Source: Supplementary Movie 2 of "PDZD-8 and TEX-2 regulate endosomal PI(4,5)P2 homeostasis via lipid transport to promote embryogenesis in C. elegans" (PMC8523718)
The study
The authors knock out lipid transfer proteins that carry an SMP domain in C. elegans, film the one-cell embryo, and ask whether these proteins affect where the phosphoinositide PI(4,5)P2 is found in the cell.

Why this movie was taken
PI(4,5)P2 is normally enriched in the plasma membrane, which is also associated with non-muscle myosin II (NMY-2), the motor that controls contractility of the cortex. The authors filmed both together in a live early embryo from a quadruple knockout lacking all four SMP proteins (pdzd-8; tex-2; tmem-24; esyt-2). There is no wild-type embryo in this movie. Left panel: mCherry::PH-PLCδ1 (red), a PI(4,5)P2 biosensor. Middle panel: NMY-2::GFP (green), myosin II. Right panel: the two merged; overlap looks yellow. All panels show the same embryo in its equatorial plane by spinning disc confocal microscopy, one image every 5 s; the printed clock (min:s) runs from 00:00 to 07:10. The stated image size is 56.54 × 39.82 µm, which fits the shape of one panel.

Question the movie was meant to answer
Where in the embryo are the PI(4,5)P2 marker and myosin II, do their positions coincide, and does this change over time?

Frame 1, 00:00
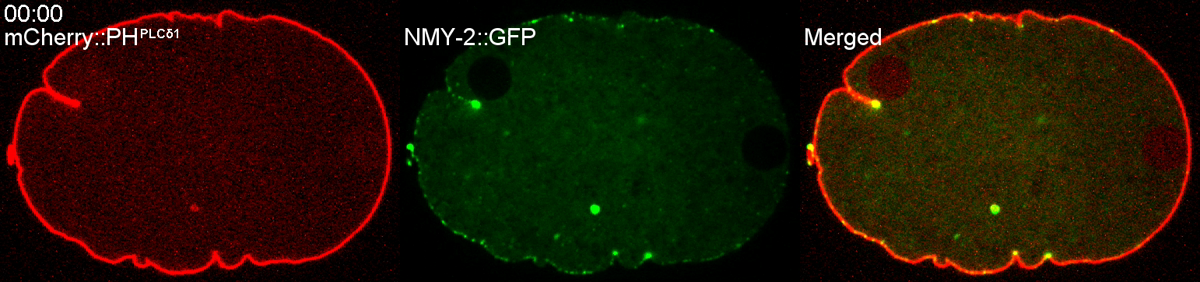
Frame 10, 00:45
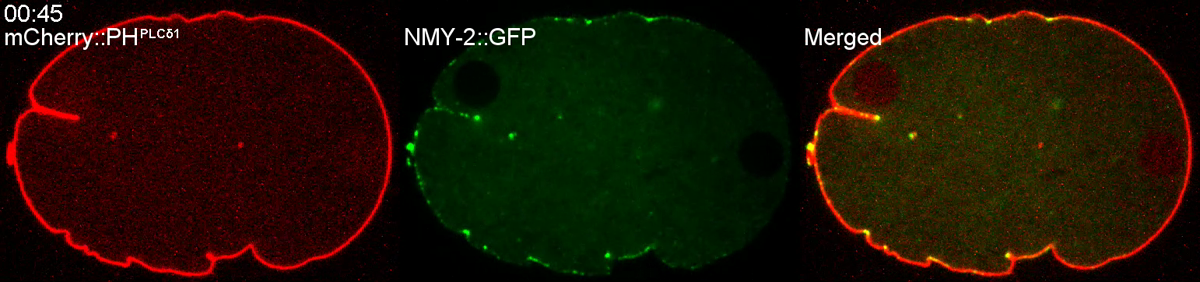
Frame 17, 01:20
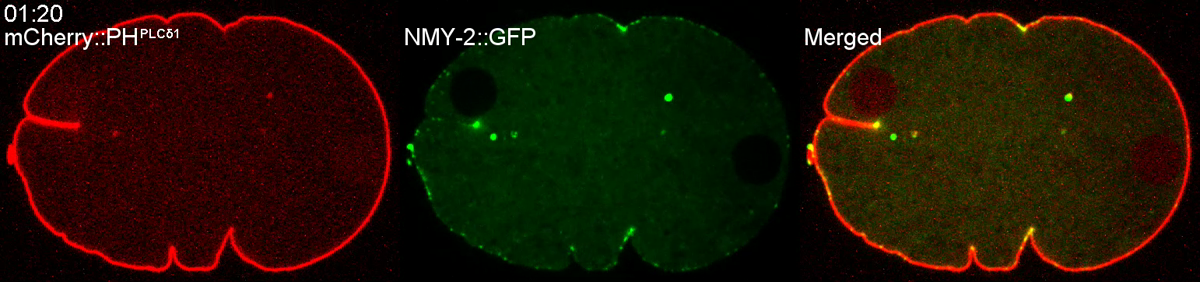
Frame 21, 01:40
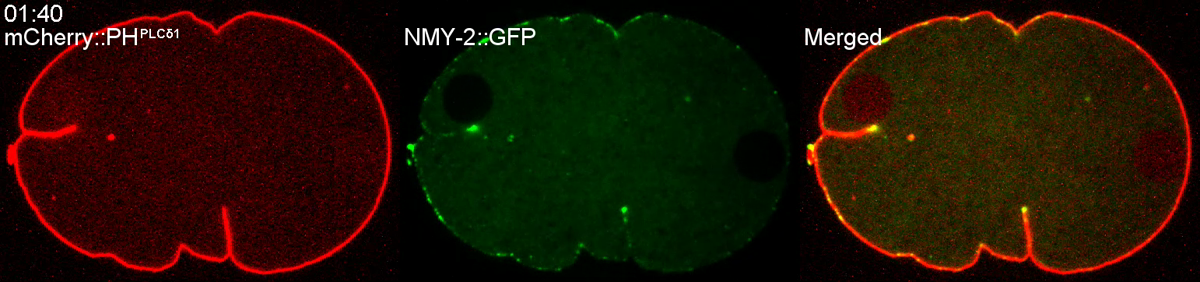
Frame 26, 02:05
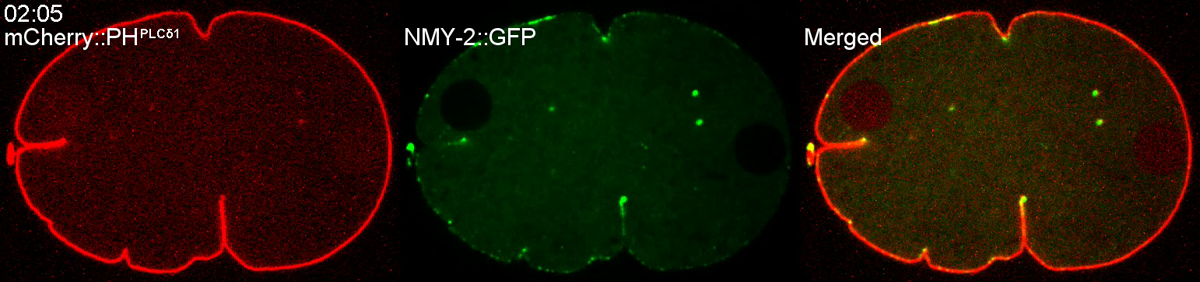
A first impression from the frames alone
Internal PI(4,5)P2-marked bodies recruit myosin II, as if a piece of contractile cortex were assembled on endomembrane. Seen: discrete internal bodies carry PH signal, NMY-2 or both throughout the movie (00:20, 01:10, 01:50-02:15, 03:00, 06:20), and one has a hollow PH-lined profile at 00:20. The background asks only about the plasma membrane. Inference: PI(4,5)P2 retained on internal vesicles in this knockout may recruit the same cortical module that it supports at the surface. Myosin there could affect vesicle trafficking or divert motor from the cortex. One plane cannot exclude tubular infoldings still joined to the surface, and this movie has no wild type.

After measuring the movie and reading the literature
Myosin on PI(4,5)P2-marked internal vesicles in mutant worm embryos
In a worm embryo lacking four lipid transfer proteins, about half of the detected internal spots of a membrane lipid normally kept at the cell surface also carry the motor that contracts the surface, which is what the source paper already reports using this same movie.

What could not be tested comes first: there is one embryo, one plane, no wild-type embryo with both colours, and no test of cause or of continuity with the surface.

The observation is real. In this embryo, which lacks all four SMP proteins, small bodies inside the cytoplasm carry the PI(4,5)P2 marker, myosin II, or both. Panels line up with the merge. At least 2 µm from the membrane, 107 of 199 PH detections (54%) had a myosin spot within 0.8 µm, in 64 of 87 frames. Random placement gave 1.7 on average, and pairing each frame with one 20-40 frames away gave 1 or 2. The link is not rigid: 92 of 199 PH detections had no myosin spot, and the share with myosin fell from 50 of 76 early to 17 of 48 late. Faint green specks are unreliable, since the inverted image gave 130. Runs with both signals in every frame reached 16 frames, but most lasted one or two. The hollow PH profile at 00:20 is a shallow dip in one noisy frame.

Other movies fit, with limits. With PH alone, 67 of 72 early QKO frames held a spot against 22 of 72 in WT, though WT overtakes late. With myosin alone, bright spots appeared in 28 of 72 QKO frames and in none of WT, but the same threshold missed visible puncta in the double knockout. When the phosphatases are also lost, large PH vesicles appear and one wears a myosin arc for about 10 s.

The best explanation is that PI(4,5)P2 remains on endosomes and the cortical machinery gathers there. The paper says so and cites this movie. Fig. 2 shows a lumen, anillin, actin, RAB-7 and RAB-11.1, and Supplementary Fig. 3 shows that both pdzd-8 and tex-2 must be lost. That the lipid causes recruitment is inferred. Harm from diverted myosin is not seen in this genotype, where all eggs hatch and divisions complete; the paper reports a myosin sink only when phosphatases are also removed. Surface folds are unlikely, because bodies persist after ruffling stops.

The principle is also known elsewhere: fly cells without the OCRL scaffold IPIP27 put actin, anillin and myosin light chain on PI(4,5)P2-rich vacuoles. What is left is a hint that bright myosin bodies carry less PH signal late (9 of 27, against 32 of 51 early), from few bodies in one embryo. The finding is confirmed and its reading supported, but it is the paper's own result.

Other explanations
1. Cross-sections of surface folds or tubes still joined to the membrane (about 4%). For: one plane, ruffles and furrows early; continuity cannot be tested in these movies. Against: bodies remain after ruffling stops (frames 72-87), lie at least 2 µm inside, and the paper finds a lumen and RAB marks. 2. Bleed-through or misregistration (about 1%). Against: PH-only and NMY-2-only bodies coexist, registration 0 px, the NMY-2 panel lacks the continuous membrane line. 3. Reporter aggregates (about 3%). For: many NMY-2 detections have little PH. Against: excess over WT with the same reporter (Fig. 3; Supplementary Fig. 3), ring shape, anillin and actin. 4. Normal WT bodies equally common: true for PH late (Fig. 1c; Supplementary Fig. 1d, not significant in mitosis and cytokinesis), not in polarity establishment (p=0.0017), the phase that opens this movie. No WT two-colour movie exists among those opened, so double-positives in WT could not be counted.

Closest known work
PMC8523718 (source, opened): same movie, same finding, same conclusion; nothing in the main claim is left as new. PMC6408333 (IPIP27, Curr Biol 2019, opened), nearest other paper: fly S2 cells without dIPIP gather PtdIns(4,5)P2 on endomembrane vacuoles with actin, Rho1, anillin and myosin light chain, and it cites the same for dOCRL loss. Same principle; differs in organism, in removing a phosphatase scaffold rather than lipid transfer proteins, and in severity. PMC5656325 (search abstract only): dOCRL and endosomal traffic in hemocytes.

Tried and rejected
First detector (1.5 µm margin, lower threshold): 534 PH spots but 69 inverted PH and 299 inverted NMY-2, too permissive. Order of arrival: inconsistent and biased. Genotype ranking in Movie 3 by noise-normalised threshold: misses visible DKO puncta. The earlier claim of double-signal runs up to 80-135 s is withdrawn: strict both-colour runs reach at most 16 frames. Radial-profile script stopped before frame 24; not used. Could not be run: WT two-colour count, a second QKO two-colour embryo, continuity with the surface. Four literature searches.

